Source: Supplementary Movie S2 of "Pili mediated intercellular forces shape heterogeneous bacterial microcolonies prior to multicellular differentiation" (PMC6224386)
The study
The authors film microcolonies, which are aggregates of a few dozen to a few thousand cells, of the bacterium Neisseria gonorrhoeae. These cells hold together through Type IV pili, thin appendages that extend and retract and can pull on their surroundings. The authors combine imaging with computer simulation to study how cells behave inside microcolonies.

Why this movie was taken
It follows the cells of two preformed microcolonies that are brought together (in such experiments, by optical tweezers or fluid flow; which was used here is not stated). One microcolony expresses YFP (shown green), the other tdTomato (shown red). The strains listed with these labels are otherwise wild type (MS11). The colours mark only which microcolony a cell came from. Single panel, epifluorescence, 60X objective, living cells. The clock printed above the image runs from 0.5 to 39.0 min over 78 frames, about 0.5 min apart. No scale bar is visible in the frames supplied.

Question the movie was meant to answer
When two microcolonies meet, what happens to their shapes over time, and how are the cells from each one distributed?

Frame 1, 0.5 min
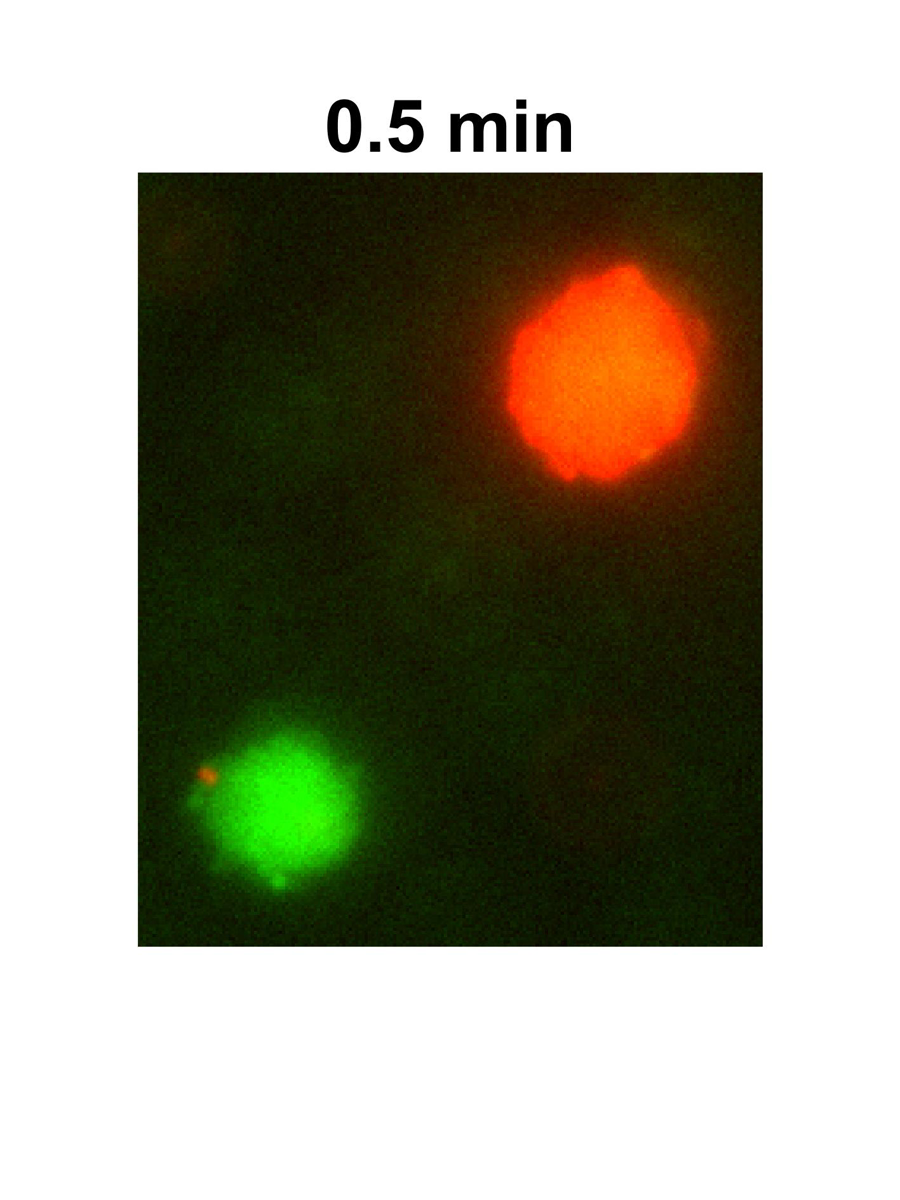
Each microcolony is a living aggregate of gonococci held together by Type IV pili. From other work, each cell extends many of these filaments, and they bind other pili, neighbouring cells or surfaces; the PilT motor then retracts them, pulling with forces of 100-180 pN (PMC8132470). Because these bonds keep forming, pulling and breaking, a microcolony is an active material: cells can stay cohesive yet exchange neighbours, so the aggregate may round up as a liquid drop does under surface tension. Bringing two together tests this. Fluid-like colonies should merge toward one sphere, whereas solid-like ones should stay stuck as a pair. The YFP and tdTomato labels mark colony of origin, so they also show whether cells mix or stay on their own side.

At present the two colonies are separate, with a gap of about two colony diameters. That is probably beyond the reach of most pili, whose mean length is about 1 µm although a few exceed 10 µm (PMC4565587). Both colonies are compact and nearly round, consistent with earlier pilus-driven rounding, and the tdTomato colony is larger. Small bumps on their rims are probably individual cells or pairs. A tdTomato speck, probably one or two cells, sits at the edge of the YFP colony, suggesting that the differently labelled cells can adhere to each other.

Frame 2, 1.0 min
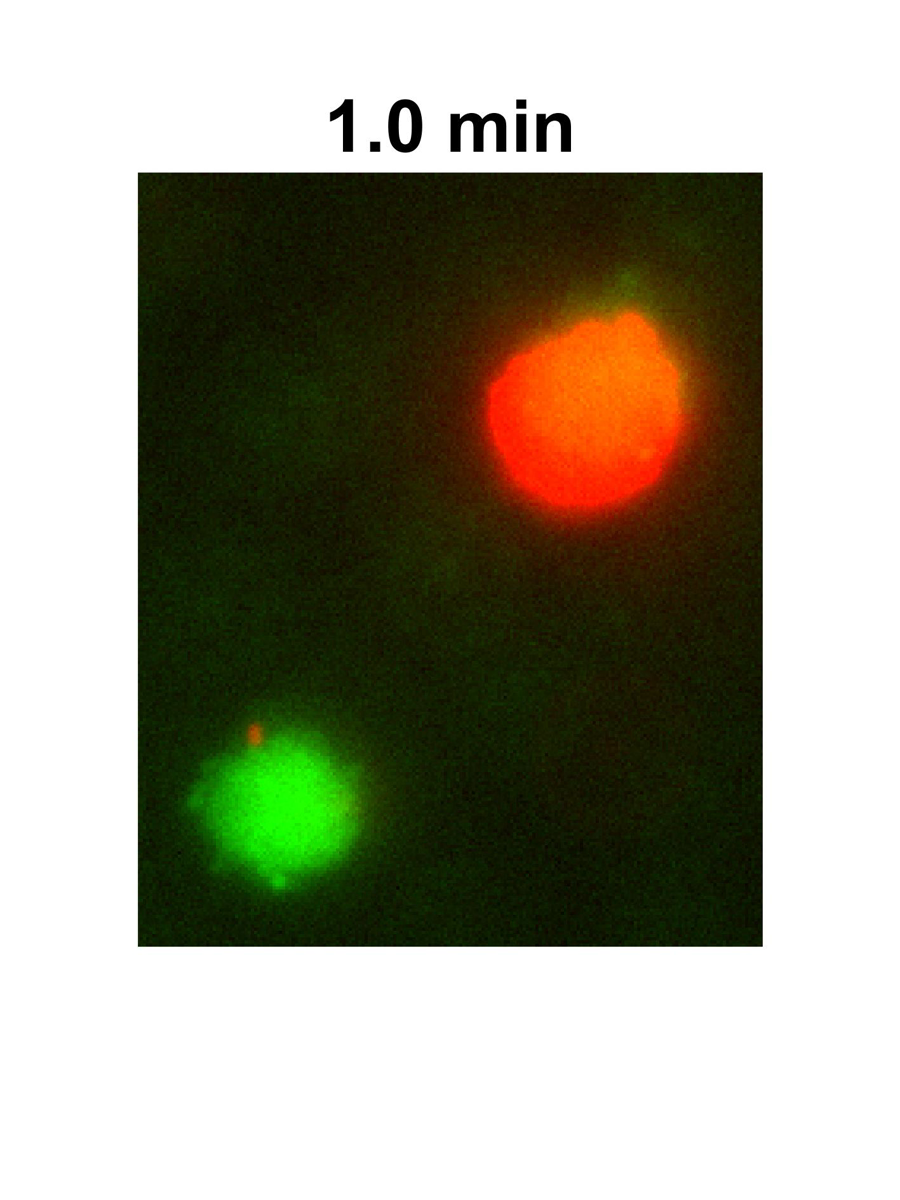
Both microcolonies are already moving toward each other as cohesive bodies. The tdTomato colony advances about a fifth of its own diameter and the YFP colony about a quarter of its own, closing roughly a fifth of the gap. The YFP image is refreshed only every second frame, so the YFP colony appears unmoved here, but its faint glow in the fresh tdTomato image has shifted. Neither colony is therefore firmly anchored to the surface. The remaining gap makes direct pulling between the colonies unlikely. Uniform flow alone would carry both the same way, so convergence favours optical trapping or pilus-driven crawling. The faint fringe trailing the tdTomato colony is that colony's own signal in the older YFP image, not YFP cells joining it.

The tdTomato speck has moved along with the YFP colony and stays at its rim. It behaves like one or two cells bound to that colony and carried by it, perhaps swinging slightly on their pilus bonds, which fits adhesion between differently labelled cells.

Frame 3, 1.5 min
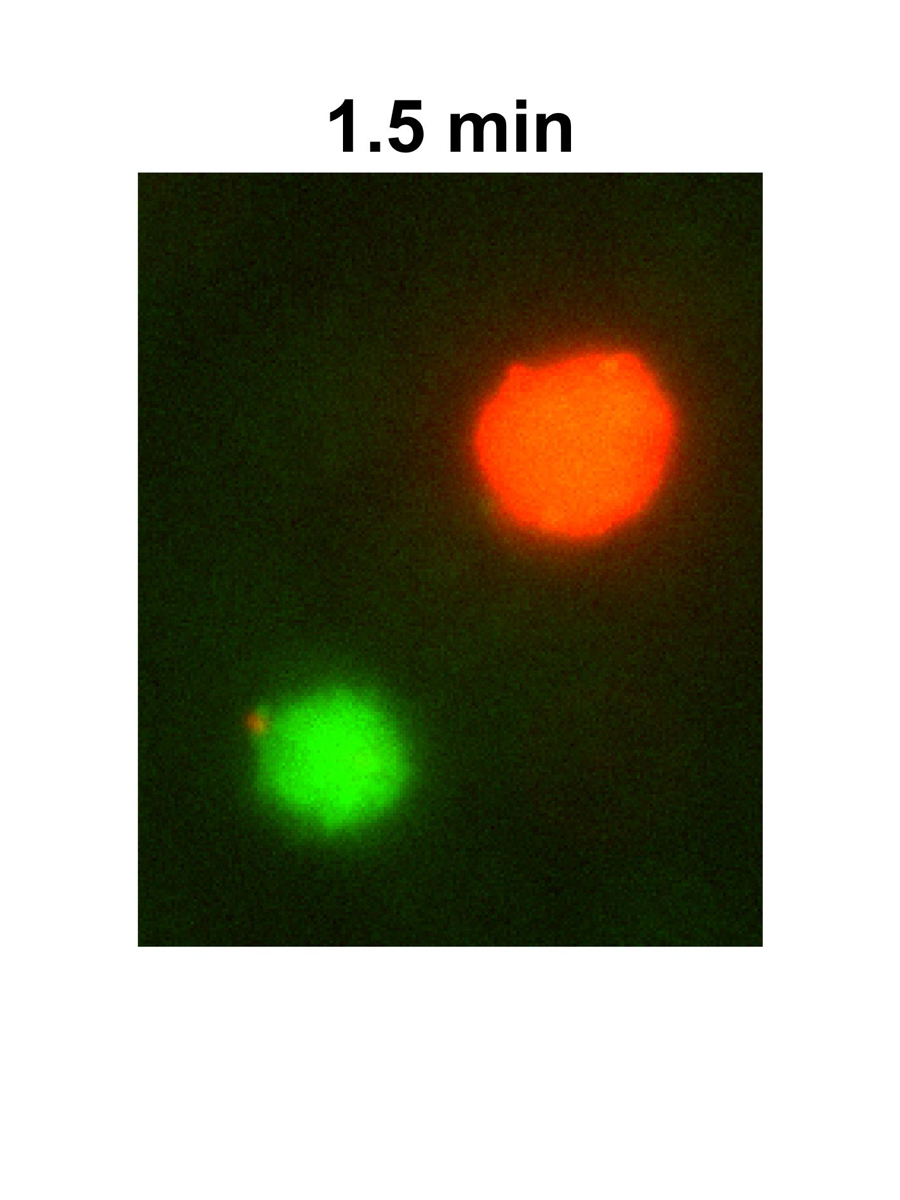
The two microcolonies keep converging at a similar pace. The YFP colony's newly refreshed image lies nearly half its diameter closer to the tdTomato colony than at 0.5 min, with about half of that step made in the past half-minute, while the tdTomato colony advances about another sixth of its own diameter. Nearly two-fifths of the starting gap has now closed, but more than one tdTomato colony diameter remains, so direct pilus pulling between the colonies still seems unlikely. Optical trapping or pilus-driven crawling remain the better candidates.

Both colonies travelled as intact, near-round bodies, so their internal pilus bonds withstood the motion. The YFP colony's earlier rim bumps are no longer evident where they were; it may have rolled or changed focus, or the protruding cells may have been drawn in. The tdTomato speck holds almost the same position on the YFP rim as at 0.5 min, although the colony has moved several speck widths. It is therefore probably attached and carried along, which supports adhesion between cells of different origin.

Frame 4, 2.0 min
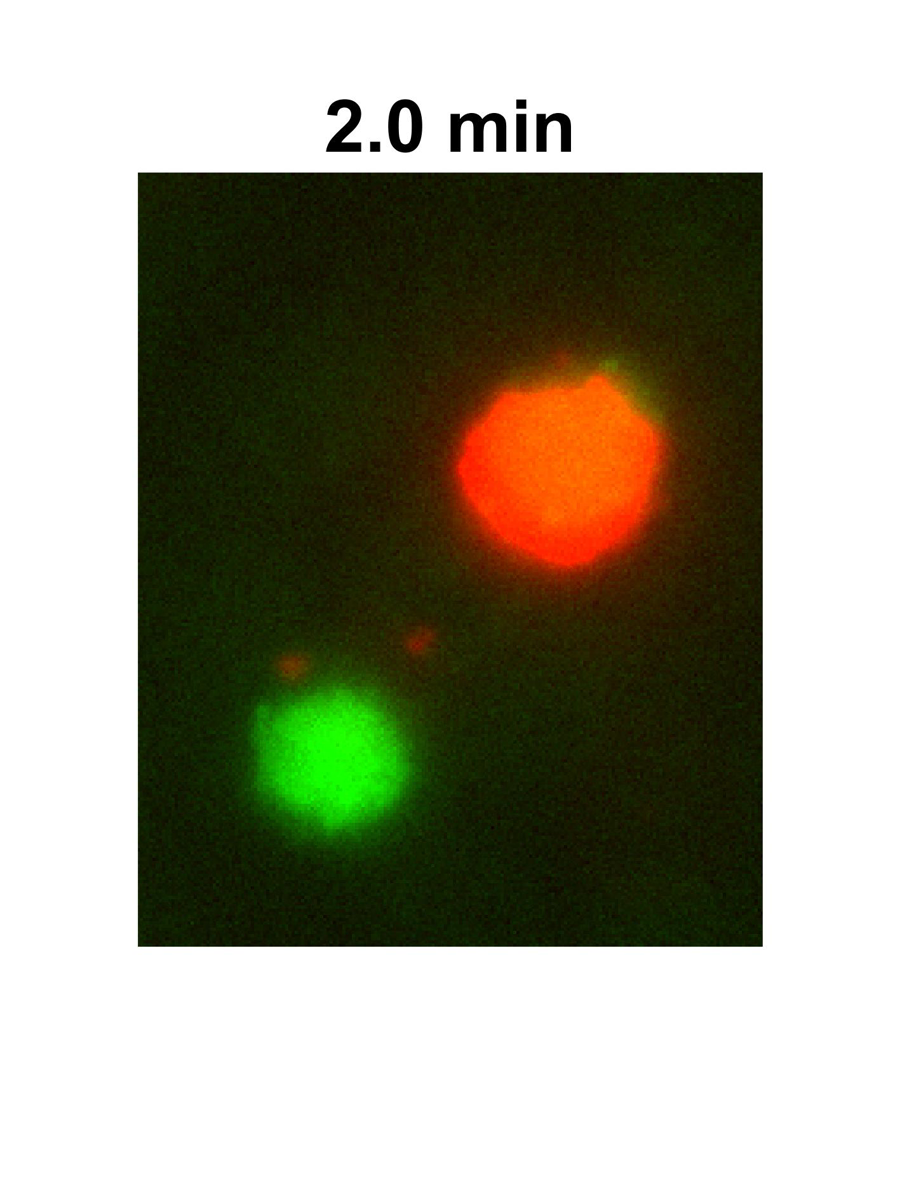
The YFP microcolony is advancing faster, not pausing: over this half-minute it covers about half its diameter while the tdTomato colony covers about 15% of its own. Only the YFP image is old; the colony's faint glow in the tdTomato image, and the specks riding on it, show the motion. The gap has shrunk to roughly 0.6 of the tdTomato colony's diameter. Whether pili already span it cannot be told without a scale, but the acceleration could reflect the first long pili pulling, as well as external handling or crawling. The fringe on the tdTomato colony's trailing side is again its own signal in the older YFP image.

The tdTomato speck has not detached: it keeps nearly the same place on the true YFP rim. A second speck is now sharp on the side of the YFP colony facing the gap. It probably corresponds to a blurred tdTomato spot seen over that colony since 0.5 min, so its cells have crawled, or been rolled, into the focal plane. A few tdTomato cells were thus probably attached to the YFP colony before the two colonies met.

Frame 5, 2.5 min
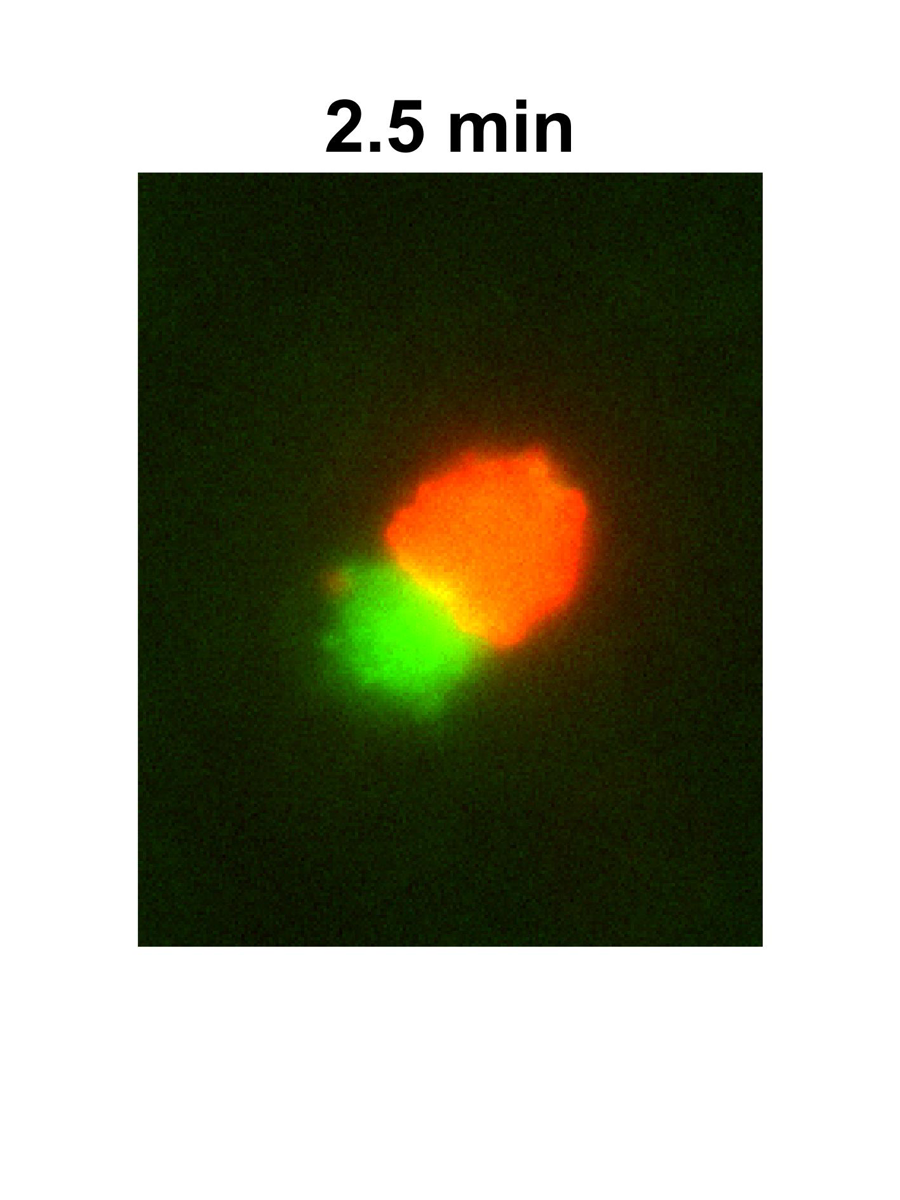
The two microcolonies have met and probably bonded through Type IV pili: within half a minute the gap has been replaced by a broad front more than four-fifths of the YFP colony's width. The YFP colony has moved almost its own diameter since its previous image a minute ago, more than half of that before 2.0 min, and the tdTomato colony about half of its own in the last half-minute. External handling or crawling could have covered most of that distance, with pilus retraction probably drawing the surfaces together at close range. In simulations of merging colonies, retraction closes the contact within seconds (PMC8132470), but the contact moment itself was not captured here.

Both colonies have lost their round outline at the junction, where they look flattened, consistent with many pili pulling across it, although partial overlap in depth could look similar. The overlapping signal forms a narrow band, which blur or overlap can produce, so it does not show mixing. A notch still marks each end of the junction, and the pair is only about 63% as wide as it is long.

One tdTomato speck has travelled with the YFP colony and still sits at its rim, supporting adhesion. The other faced the gap and is no longer distinguishable, so it probably lies within the new junction.

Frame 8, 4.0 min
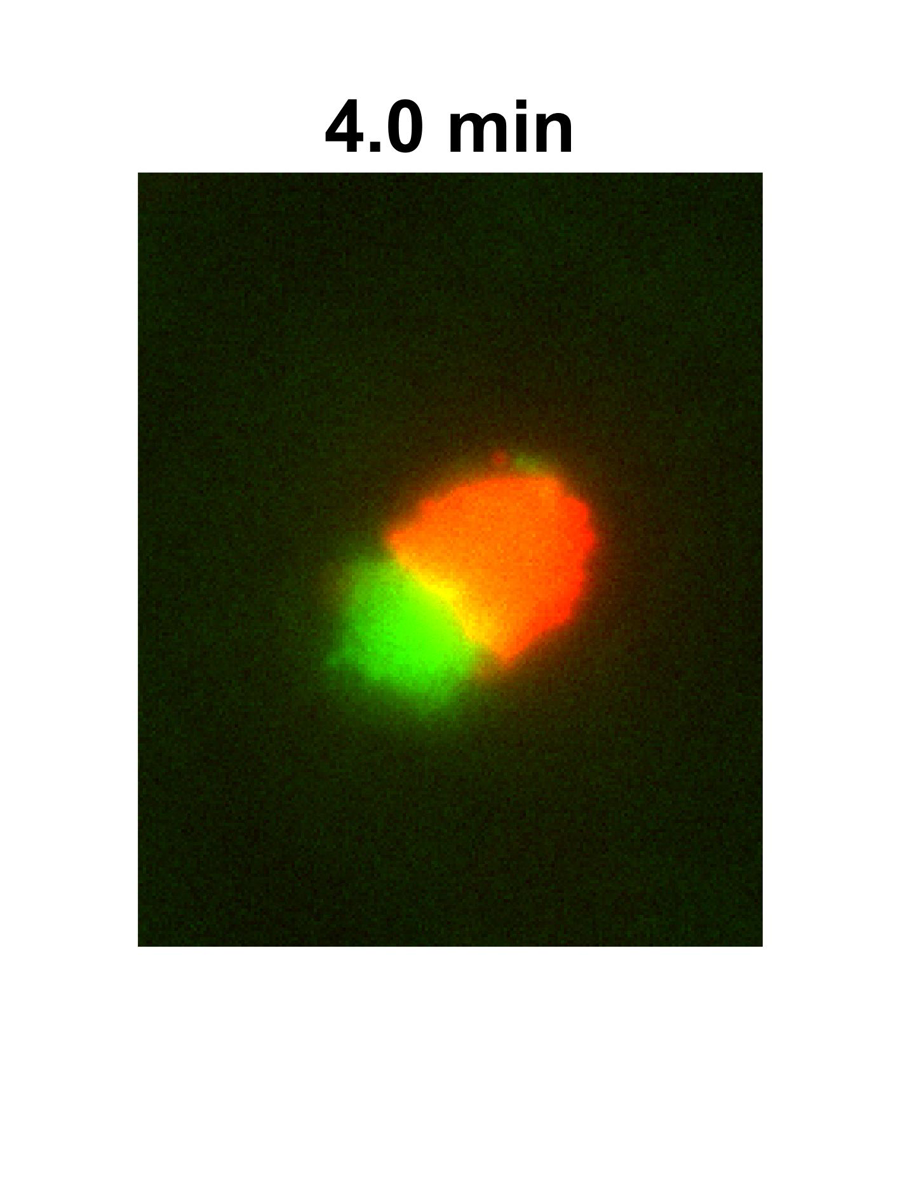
The bonded pair is holding together and starting to remodel locally, but it is far from becoming one sphere: its width rises only slightly relative to its length. Over 1.5 min the tdTomato colony's flank above the junction has smoothed, and its edges taper into corners at both ends of the front, probably because cells there are pulled toward the YFP colony by retracting pili. Its bumpy far side has also drawn in slightly, though tilting of the colony could contribute. The YFP colony keeps nearly the same size, and the overlap band has not clearly broadened, so there is no sign of large-scale mixing.

The tdTomato speck on the YFP rim faded progressively; it may have left the focal plane or joined the colony. Small YFP specks sit at the tdTomato colony's far rim in the fresh images at 2.5 and 3.5 min, so a few YFP cells are probably attached there. The brighter fringe at 4.0 min adds nothing to this, because the tdTomato colony has shifted slightly since that YFP image was taken.

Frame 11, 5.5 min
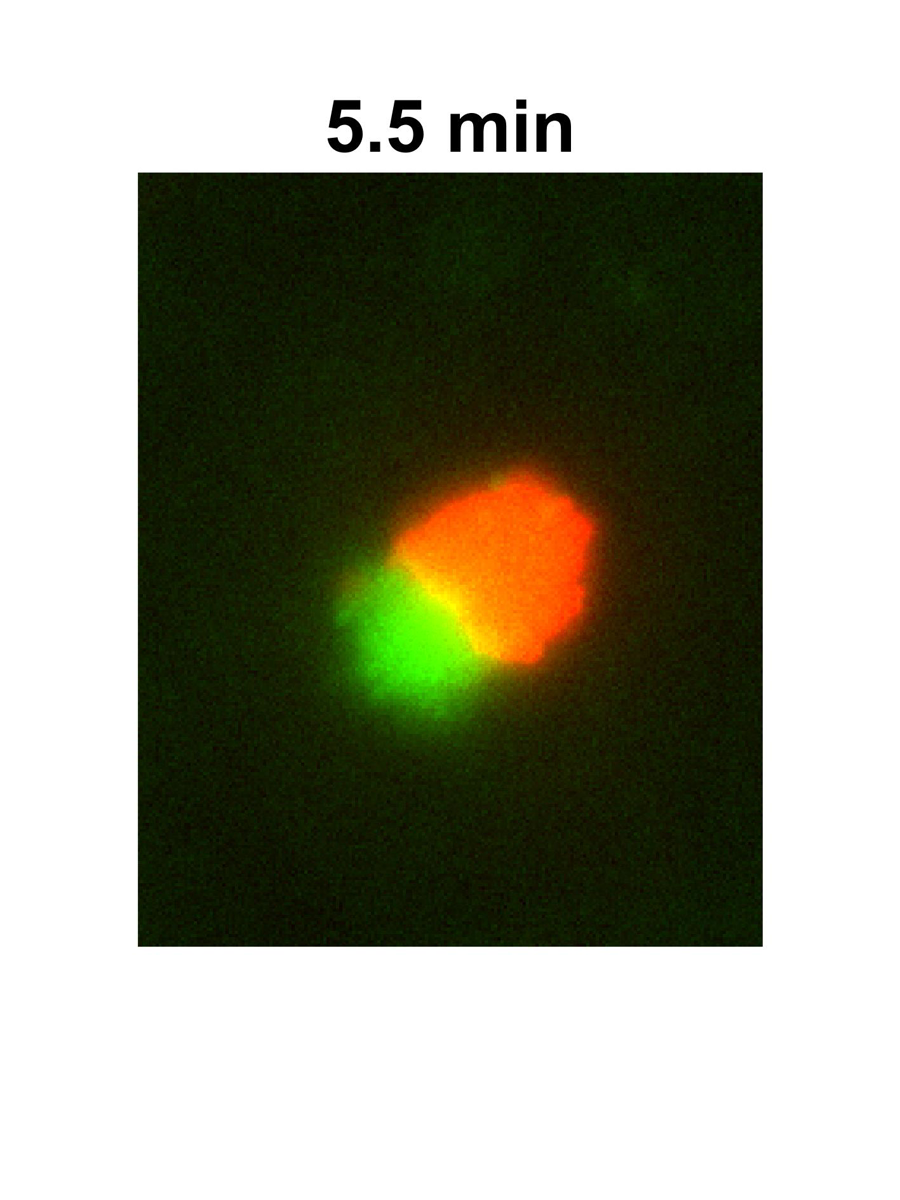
The joined microcolonies stay firmly bonded but barely advance toward a sphere. The pair keeps about the same overall length, and the notch between the colonies beside the YFP rim persists. If the aggregate behaves as a liquid, relaxation must therefore take much longer than the half-minute in which the colonies met, plausibly because cells can move only as crowded pilus bonds break and re-form. The overlap band stays narrow, so most cells remain on their side of origin.

Remodelling is confined to the surface: the pointed tdTomato corner at the junction's lower end becomes blunter, and the far rim turns more angular. Cells there are probably being pulled by pili, though slight tilting of the pair could also change the outline. The YFP colony's outer edge is blurred, so its shape is less certain.

The faint tdTomato speck on the YFP rim persists, weakening my suggestion that it had left or joined the interior; focus changes probably dimmed it. The specks on the tdTomato rim vanish and reappear, so they too probably move in and out of focus.

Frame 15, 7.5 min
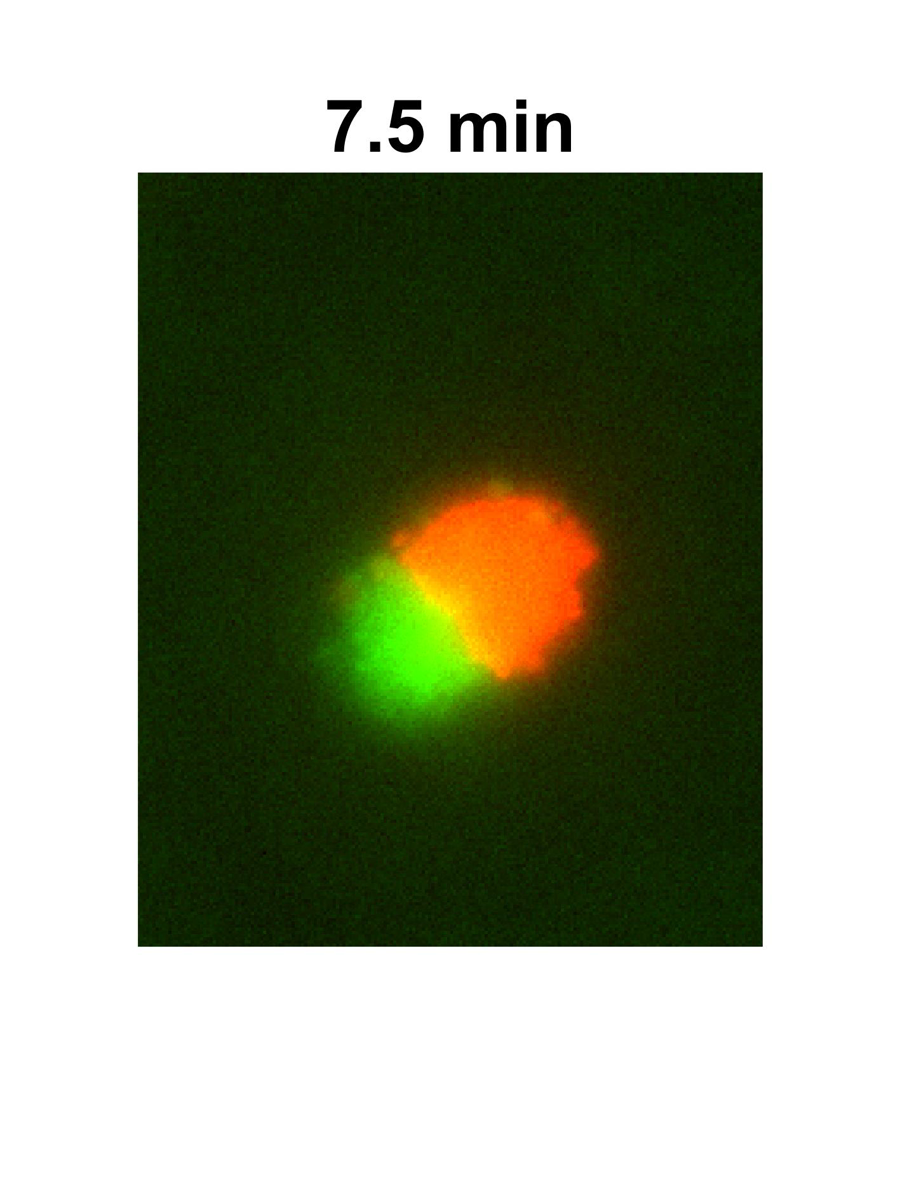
Cells at the edge of the junction are rearranging much faster than the pair as a whole. A tdTomato bud appears in the notch beside the YFP colony by 6.0 min, and by 6.5 min it looks like two specks, one lying farther onto the YFP side. By 7.0 min that speck is clearly separate, and by 7.5 min it is no longer distinct. A few tdTomato cells are probably being pulled along the YFP surface by pili, where they have fewer neighbours holding them than interior cells do. Tilt bringing already attached cells into focus could look similar.

The tdTomato colony's angular far end becomes a rounder dome, consistent with active relaxation, though new bumps along the rim show this is uneven. The overlap band stays narrow, so any exchange is limited to the surface.

YFP specks at the tdTomato colony's far rim persist throughout, strengthening the case that a few YFP cells are attached there.

